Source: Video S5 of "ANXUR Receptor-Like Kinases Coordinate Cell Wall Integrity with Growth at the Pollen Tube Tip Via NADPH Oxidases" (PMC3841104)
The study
The authors use mutants, over-expression lines and live imaging to ask how the receptor-like kinases ANX1 and ANX2, present in the plasma membrane at the pollen tube tip, relate to cell wall integrity, reactive oxygen species, calcium and tip growth in Arabidopsis.

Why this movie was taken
To follow cytosolic calcium in pollen germinated in vitro. Three columns, labelled in the frames: a young growing wild-type (WT) pollen tube, an arrested wild-type bulge, and a bulge of the anx1 anx2 double mutant. All express the cytosolic FRET calcium sensor YC3.60. The top row appears to be bright-field; the bottom row is the CFP/Venus ratio image in false colour (calibration bar not shown in these frames; warmer colours are presumed to mean higher calcium). Speckle outside the cells is probably ratio noise. Confocal imaging, one frame every 4 s, printed clock 0 to 120 s. Scale bar 5 µm. Arrows in some frames were added by the authors.

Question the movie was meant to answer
How do cytosolic calcium and cell shape behave over time in each of the three cells, and do they differ?

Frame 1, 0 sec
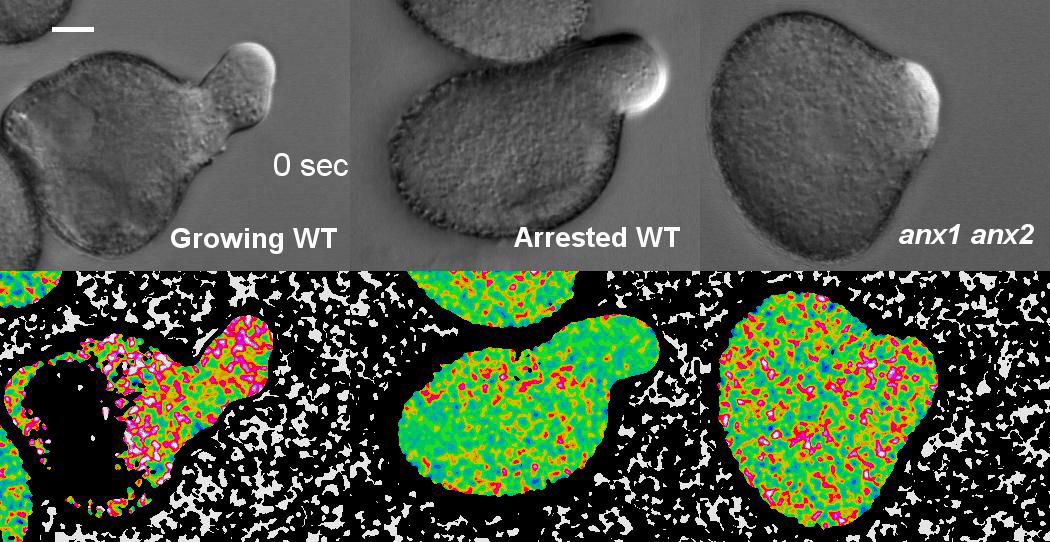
Each pollen grain is one vegetative cell that germinates by pushing a wall-bound dome through an aperture and extending it as a tube. In growing tubes studied elsewhere, calcium enters at the apex and keeps a steep tip-high gradient, often oscillating, which helps tune exocytosis and actin, while turgor stretches the soft new pectin wall. ANX1 and ANX2, in the tip plasma membrane, are thought to help match secretion to wall strength; known double mutants tend to burst soon after germination. The YC3.60 ratio, reporting cytosolic calcium, will show whether calcium dynamics accompany growth, and whether they persist without these kinases.

At time zero the growing wild-type cell has a short tube whose apical ratio exceeds that of its neck, consistent with a tip-focused calcium pool. Its grain lacks usable sensor signal over a large area, probably a vacuole that excludes cytosol, so the high values bordering it may be low-signal noise. The arrested wild-type bulge has a low, nearly even ratio with no apical maximum, as if tip influx were quiet. The anx1 anx2 cell has only a broad, shallow bulge; its ratio is patchily higher than the arrested cell's throughout, without a clear tip gradient. The cell is intact, and one frame cannot show growth or oscillation.

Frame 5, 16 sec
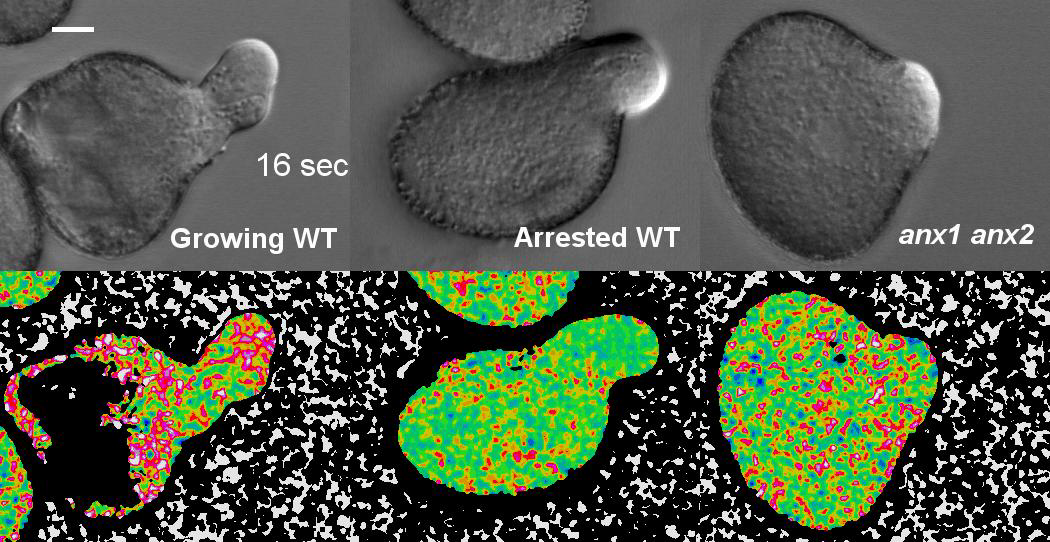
The growing wild-type tube is extending slowly while keeping calcium highest toward its apex. Its dome advances steadily, by about 0.4-0.5 µm in 16 s (roughly 0.03 µm/s), and the apical ratio stays above that of the shank. Single patches change from frame to frame, so I see no clear oscillation yet, but the persistent gradient fits continuing calcium entry at the tip as turgor stretches new wall there. In its grain, the sensor-free area changes outline and the cytosol around it redistributes, probably because a mobile vacuole and streaming cytoplasm are shifting.

The arrested wild-type bulge neither extends nor raises its ratio beyond frame-to-frame flicker, which supports quiet tip influx where growth has stopped. The anx1 anx2 bulge also keeps its shape and remains intact. Its ratio is still patchy, generally above that of the arrested cell, with no lasting maximum at the bulge. This interval therefore gives no sign of a growth-associated calcium gradient in the mutant, although 16 s could miss a slow oscillation.

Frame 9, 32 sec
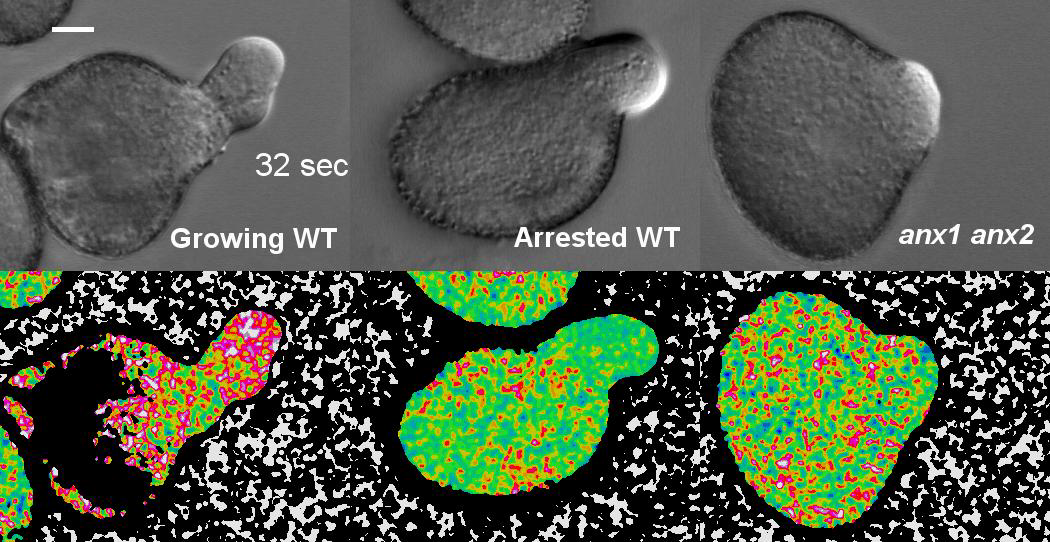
The growing wild-type tube makes a growth spurt, and its apical calcium peaks as the spurt ends. The tip advances about 0.8-0.9 µm in 16 s, and well over half of that falls between 24 and 32 s, fastest at 24-28 s. The apical ratio is moderate at 20-24 s, still patchy at 28 s, when high values lie behind and along one flank of the apex, and high across the dome only at 32 s, while the base stays lower. Extension therefore seems to start about one frame before the calcium peak. One likely explanation is that sudden yielding of the apical wall opens calcium channels in the membrane, and the calcium then tunes secretion and actin. In oscillating Arabidopsis tubes studied elsewhere, calcium likewise follows growth by about 4 s (PMC5853864). That delay equals the sampling interval here, and a single rise is not yet an oscillation.

The arrested wild-type bulge keeps its shape and a low, even ratio, lower than much of its own grain. The anx1 anx2 bulge also neither extends nor bursts, and its patchy ratio shows no sustained apical rise. In these cells, then, the tip calcium rise accompanies growth; the mutant's lack of one could be a cause or a consequence of not growing.

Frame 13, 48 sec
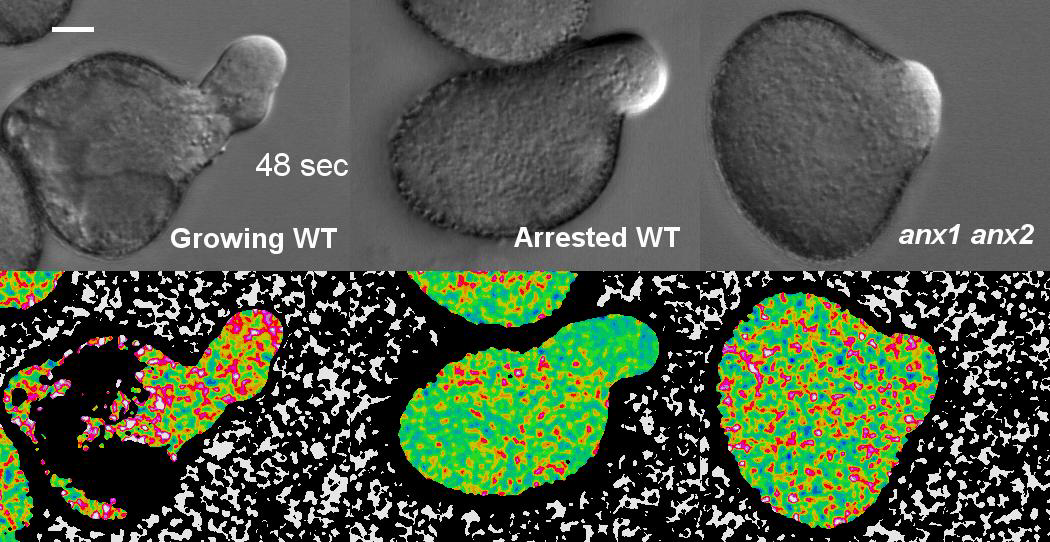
The growing wild-type tube almost stalls as its calcium rise subsides. The tip gains only about 0.2 µm in 16 s, most of it before 40 s, after which it creeps by well under 0.1 µm to 48 s. The very high ratio across the dome at 32 s eases by 36 s and reaches a low near 40 s; by 48 s the higher values lie mainly toward the apex, above a lower shank. The rise was therefore a transient, probably ended by reduced influx plus pumping of calcium out of the cytosol. Slow extension and lower calcium fit less stretching of the apical wall, or new wall that has stiffened, but the movie cannot tell these apart. A second peak would be needed to call it an oscillation.

In its grain, a smooth, rounded compartment becomes distinct where sensor is absent, and sensor-bearing cytosol separates it from another empty area, strengthening the vacuole interpretation.

The arrested wild-type and anx1 anx2 bulges neither extend nor burst. The arrested bulge stays evenly low; the mutant's high patches shift without a sustained apical transient.

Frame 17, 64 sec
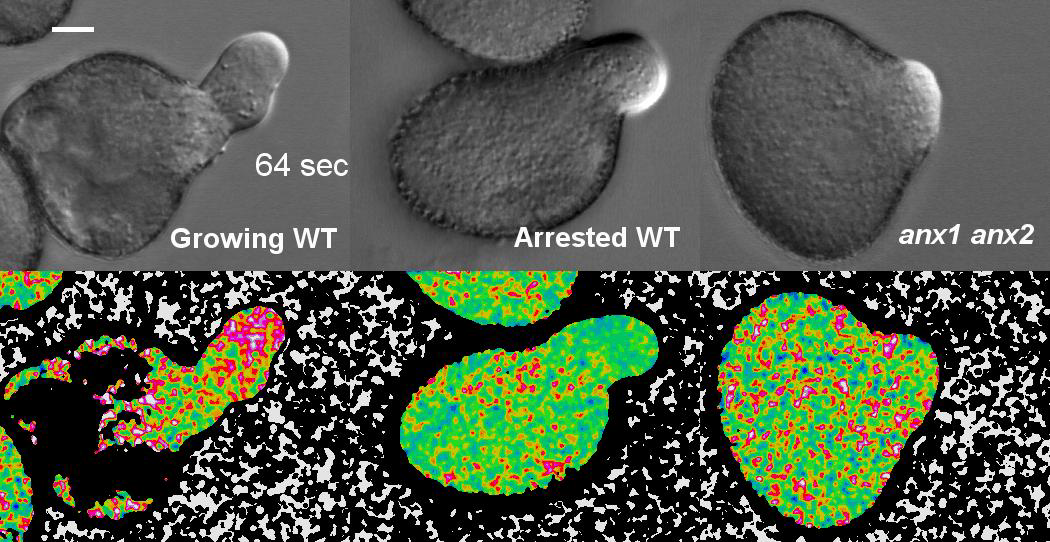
The growing wild-type tube raises its apical calcium a second time while the tip is almost still, so apical calcium is now plausibly oscillating. The ratio is patchily high at 52 s and spreads across most of the dome by 56 s, yet the tip gains only about 0.1 µm over those 8 s. Extension picks up afterwards, with about 0.3 µm between 56 and 64 s, as the ratio eases but stays well above the base of the tube. Here, unlike in the first rise, calcium does not follow a growth spurt; it could have been released or admitted without stretch, and may have helped restart secretion and growth. This peak follows the first by about 24 s, but two peaks cannot establish a regular period.

In its grain, the rounded compartment loses its clear outline and the sensor-bearing cytosol rearranges, consistent with a mobile vacuole.

The arrested wild-type bulge stays evenly low and does not extend. The anx1 anx2 bulge also stays intact and static; its high patches move without building into an apical pulse, even over a window now covering two wild-type peaks.

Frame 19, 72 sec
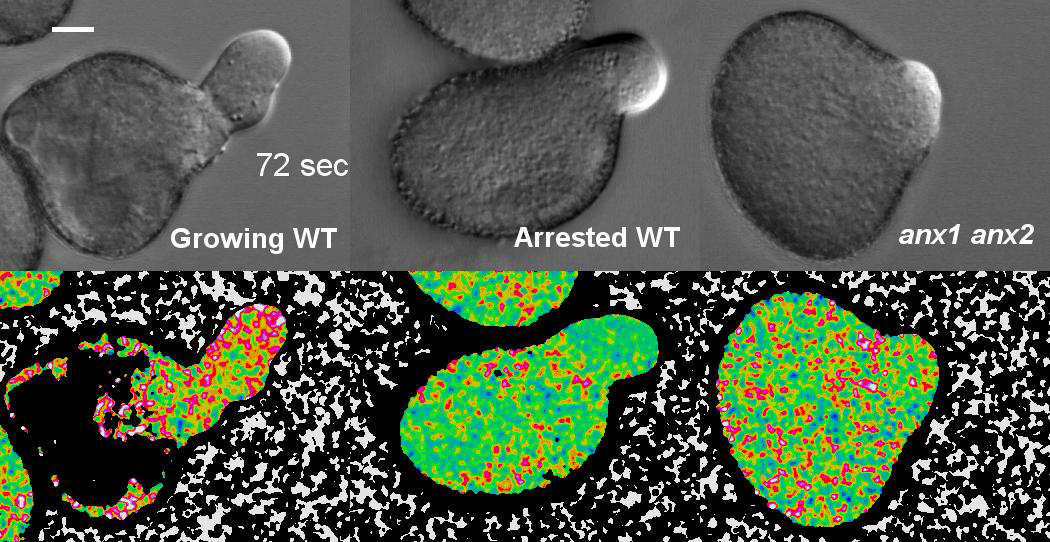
The growing wild-type tube has come down from its second calcium rise without losing its tip-high gradient. By 68 s the dome's ratio is back near its level before the rise, and at 72 s it is about the same or slightly higher, strongest along the apical edge and still clearly above the shank. Reduced channel influx, with pumping, buffering and diffusion of calcium toward the shank, would explain this. There is no third peak yet, so oscillation remains plausible but without a measured period. The tip gains about 0.4 µm in 8 s, faster than during the stall around 40-56 s, so the tube extends well between peaks, and a calcium peak is not needed at the moment of fastest growth.

In its grain, the cytosol bordering the sensor-free area thins and rearranges again, as expected around a mobile vacuole.

The arrested wild-type bulge remains evenly low and static. The anx1 anx2 bulge stays intact without extending; a cluster of high patches behind it at 72 s appears in one frame only and is not centred on its apex, so it does not count as a tip pulse.

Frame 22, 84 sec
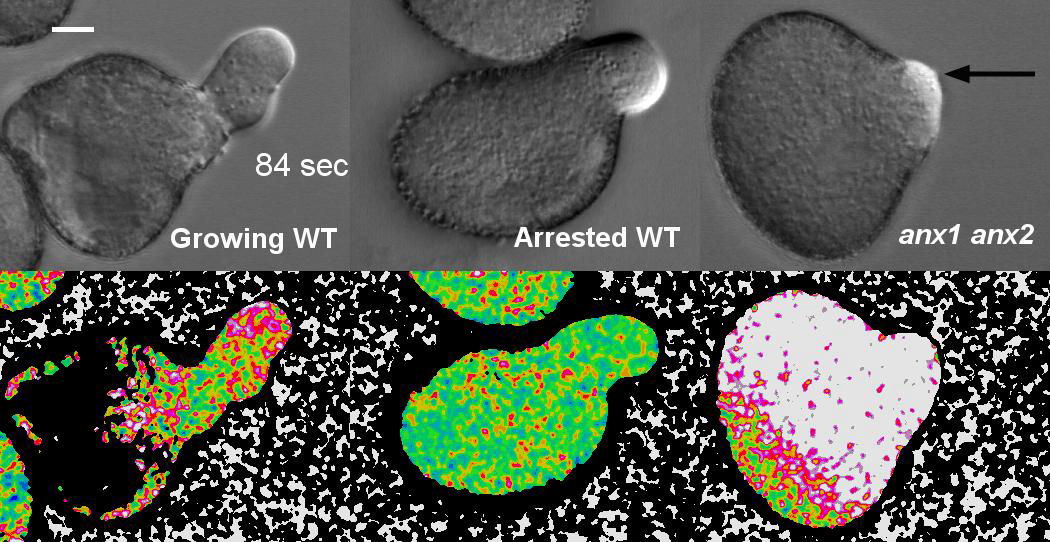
The anx1 anx2 cell first raises calcium in its bulge and then abruptly loses calcium homeostasis, although its outline still looks intact. At 76 s the bulge ratio climbs clearly above everything it showed in the first 72 s, at the site of the authors' arrow in the ratio image, and it stays up at 80 s while the far half of the grain does not change. By 84 s the ratio saturates through the bulge and most of the grain, leaving only the flank opposite the bulge lower. Calcium therefore probably entered at the bulge, slowly for 4-8 s and then in a flood that crossed roughly 20 µm within one frame. A weak wall that yields could open membrane channels, or the membrane may have begun to leak invisibly; spread may combine diffusion with release from internal stores. The bulge edge looks slightly more angular where the second arrow points, perhaps local yielding, but no cytoplasm has visibly escaped.

Wild-type tip calcium behaves differently: the growing tube's apical ratio rises modestly at 76-84 s, probably the start of a third rise, mostly in its dome as the tip gains about 0.3-0.5 µm. The arrested bulge stays low and static, so arrest alone does not explain the mutant's surge.

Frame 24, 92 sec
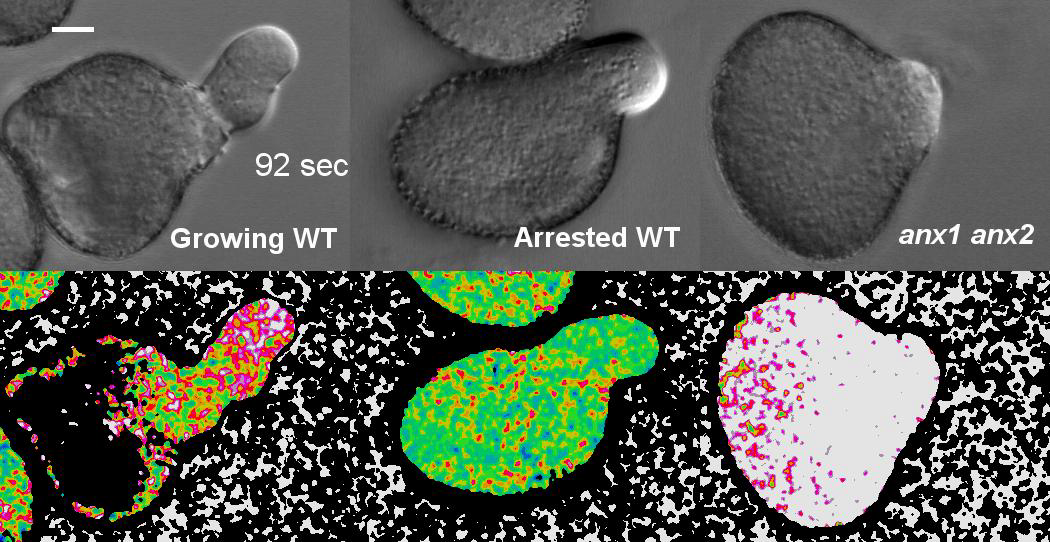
The anx1 anx2 bulge now ruptures, and its calcium surge becomes cell-wide before much content is lost. By 88 s the ratio saturates even at the far pole, while a thin, faint streak leaves the shoulder of the bulge near where the arrow pointed. By 92 s hazy material spreads from that spot and the bulge edge has lost contrast, so turgor is probably driving cytoplasm through a small breach. The grain has not visibly collapsed, which suggests limited discharge so far. The local bulge rise at 76 s came about 12 s before visible leakage, and the flood at 84 s one frame before it, but an undetectably small membrane leak could have come first. About a third of the far side drops out of saturation by 92 s, perhaps through pumping or sensor redistribution.

The growing wild-type tube builds its third calcium rise to a peak at 92 s, strongest in the dome and reaching into the shank, as its tip gains about 0.4 µm. Peaks at about 32, 56 and 92 s, 24 and then 36 s apart, strengthen the case for recurring but irregular pulses, here without rupture. The arrested bulge stays low and static.

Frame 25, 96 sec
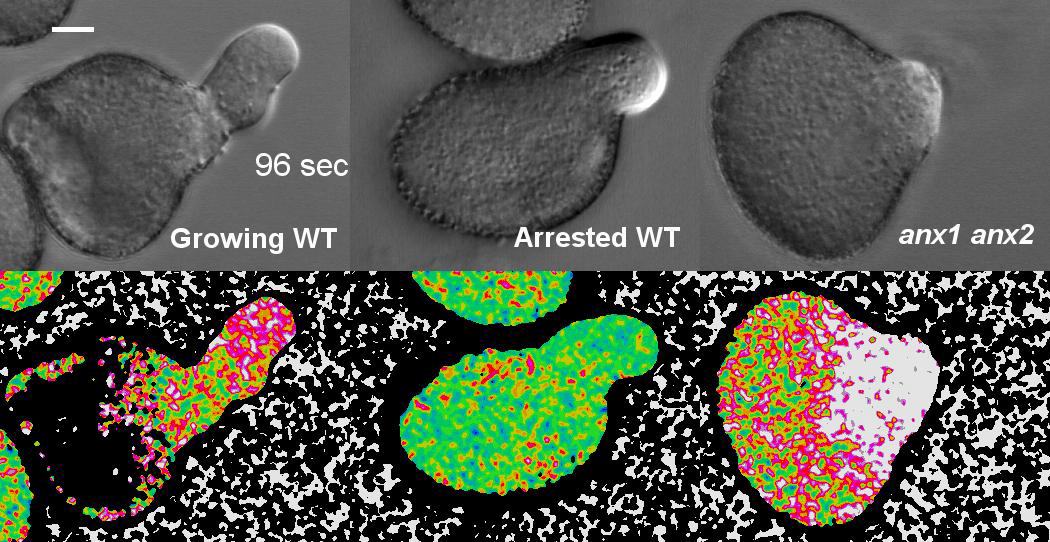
The anx1 anx2 cell is now clearing its calcium surge from the far side of the grain, while the ruptured bulge stays flooded. Within 4 s the half farthest from the bulge drops from mostly saturated to a mixed, moderate ratio, still above its level before the surge, but roughly 12 µm of cytosol, including the bulge, remains saturated. This polarity supports a local entry site: calcium probably still enters at the breach, while pumps, organelle uptake and buffering lower it elsewhere. Such quick recovery suggests that membranes away from the bulge still work, although cytoplasm moving toward the leak could contribute. The haze outside has grown only slightly and the grain keeps its shape, so discharge is slow or has slowed, perhaps because the breach is small or partly plugged.

The growing wild-type tube begins to ease from its third rise, with its dome still above the shank, and its tip gains a further 0.15-0.2 µm. The arrested bulge stays low and static.

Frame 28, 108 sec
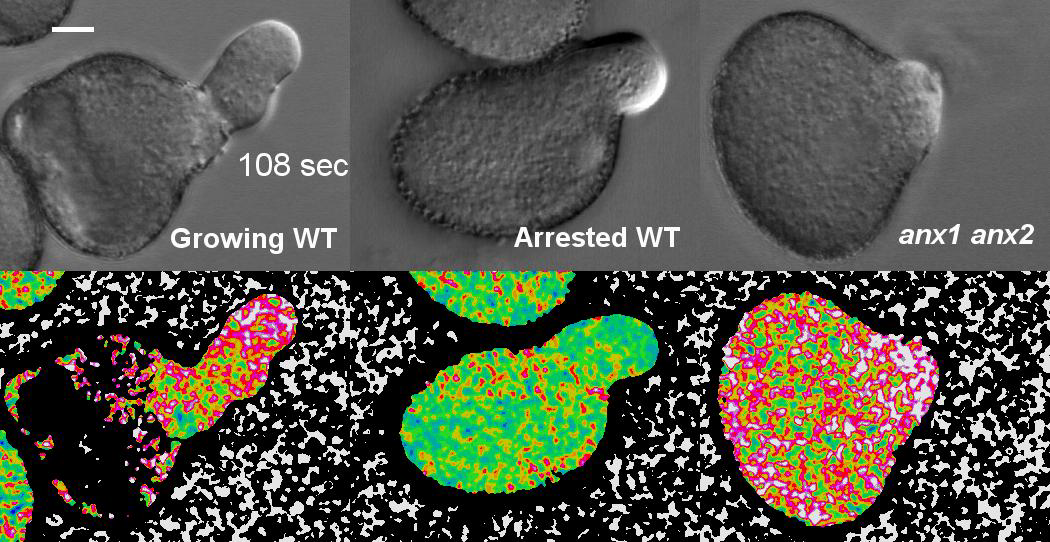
The anx1 anx2 cell's calcium is evening out: the high zone retreats toward the breach while the far side stops recovering. The saturated cytosol shrinks steadily, from roughly 12 µm deep at 96 s to mainly the bulge at 104 s, and even the bulge is patchy by 108 s. Entry at the bulge has probably fallen, letting pumps and organelle uptake catch up there; partial resealing or plugging is a guess. The far side is somewhat higher at 104-108 s than at 100 s and well above its level before the surge, perhaps as calcium spreads through the grain, though sensor loss could also make the ratio noisier. The cell keeps its shape, but the grain has drawn in by about 0.1 µm in radius since before the surge, as if a little turgor and volume have been lost.

The growing wild-type tube dips slightly at 100 s, then raises calcium across its dome at 104 s and keeps it high at 108 s, while advancing about 0.5-0.6 µm, one of its faster stretches. This fourth rise follows the third by only about 12 s from a shallow dip, so it may be a second crest of the same episode, and the pulses keep no regular period. The arrested bulge stays low and static.

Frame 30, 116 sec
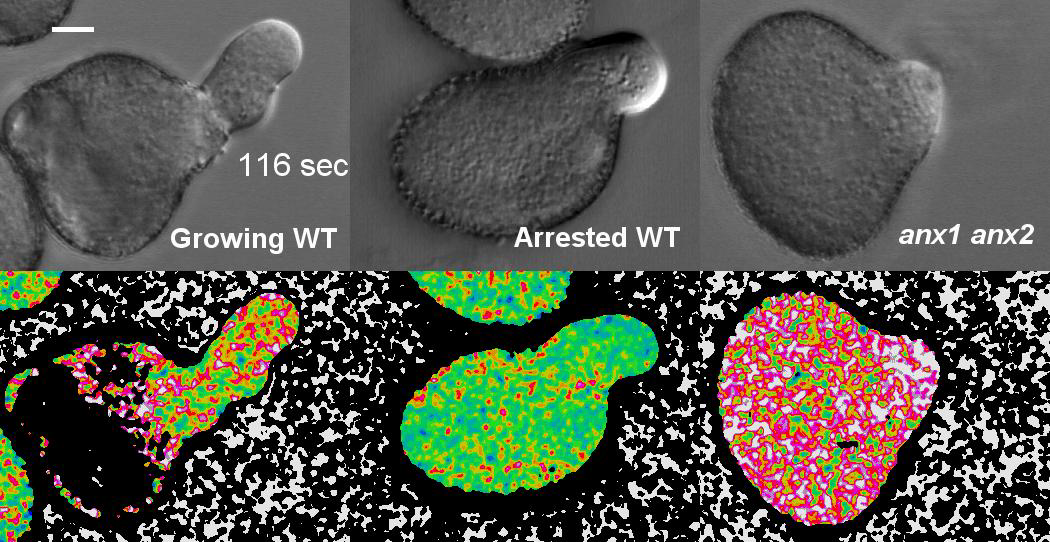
The growing wild-type tube ends its fourth calcium rise quickly, and its extension slows. Its dome falls from largely high at 108 s to a moderate, mixed ratio at 112 s, and by 116 s only small high patches remain along the apical edge and flank. Less apical influx, with continued pumping and buffering, would explain this decline. The tip gains about 0.2 µm in 8 s, slower than just before but not a pause. In its grain, sensor-bearing cytosol shifts around a more sharply bounded empty region, consistent with a moving vacuole.

The anx1 anx2 cell has not restored low calcium: its bulge stays high, and by 116 s high patches are denser across the grain, so clearance has stalled or reversed. Continued entry at the breach is likely, but a small signal gap in the grain suggests that sensor loss or dimming may be adding ratio noise. The cell keeps its shape, with only faint haze outside; the bulge outline looks softer, probably from a small focus change, so it says little about the breach. The arrested bulge stays low and static.

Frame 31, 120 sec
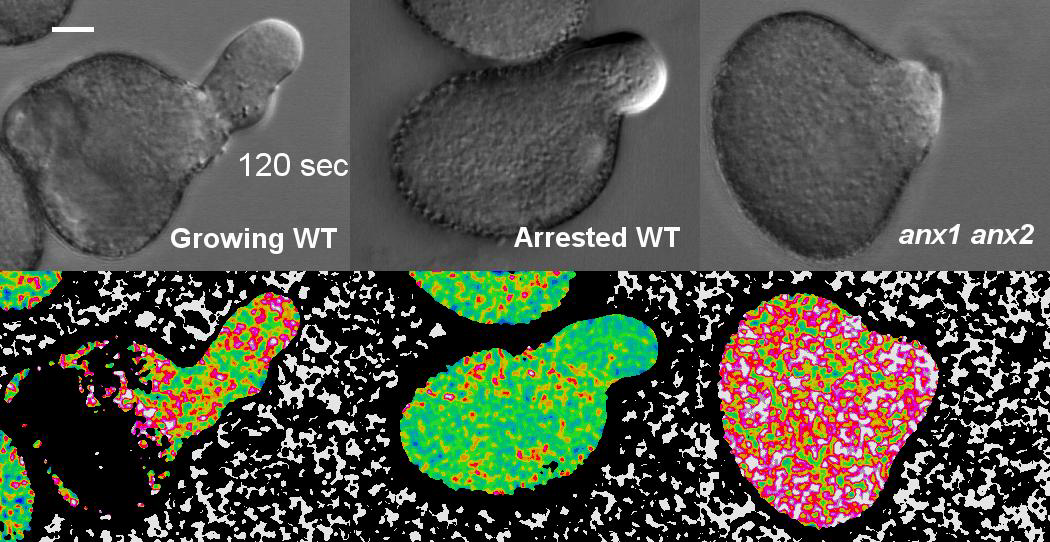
The anx1 anx2 cell ends the movie still unable to restore low calcium. Its bulge stays highest and the grain holds a raised plateau, with no further climb since 116 s and well above the level before the surge. Continued calcium entry at the breach probably balances or outpaces pumping, although dimming sensor could add noise; the signal gap at 116 s has closed, so it was no firm evidence of sensor loss. The curl of material outside the bulge and its rough surface stand out again now that the bulge is back in focus, much as at 100-108 s, so they do not show fresh discharge. The grain has not collapsed; it remains only about 0.1 µm smaller in radius than at the start.

The growing wild-type tube keeps its apex modestly above the shank and gains roughly another 0.1 µm. Slightly more high patches in its dome are within flicker, so they do not make a fifth rise. The arrested bulge stays low and static.

Over 120 s, then, growth accompanied recurring tip pulses and arrest accompanied quiet calcium. The mutant showed no repeated tip pulses, only one local bulge rise at 76-80 s that led into the surge and rupture. One cell each cannot establish cause.

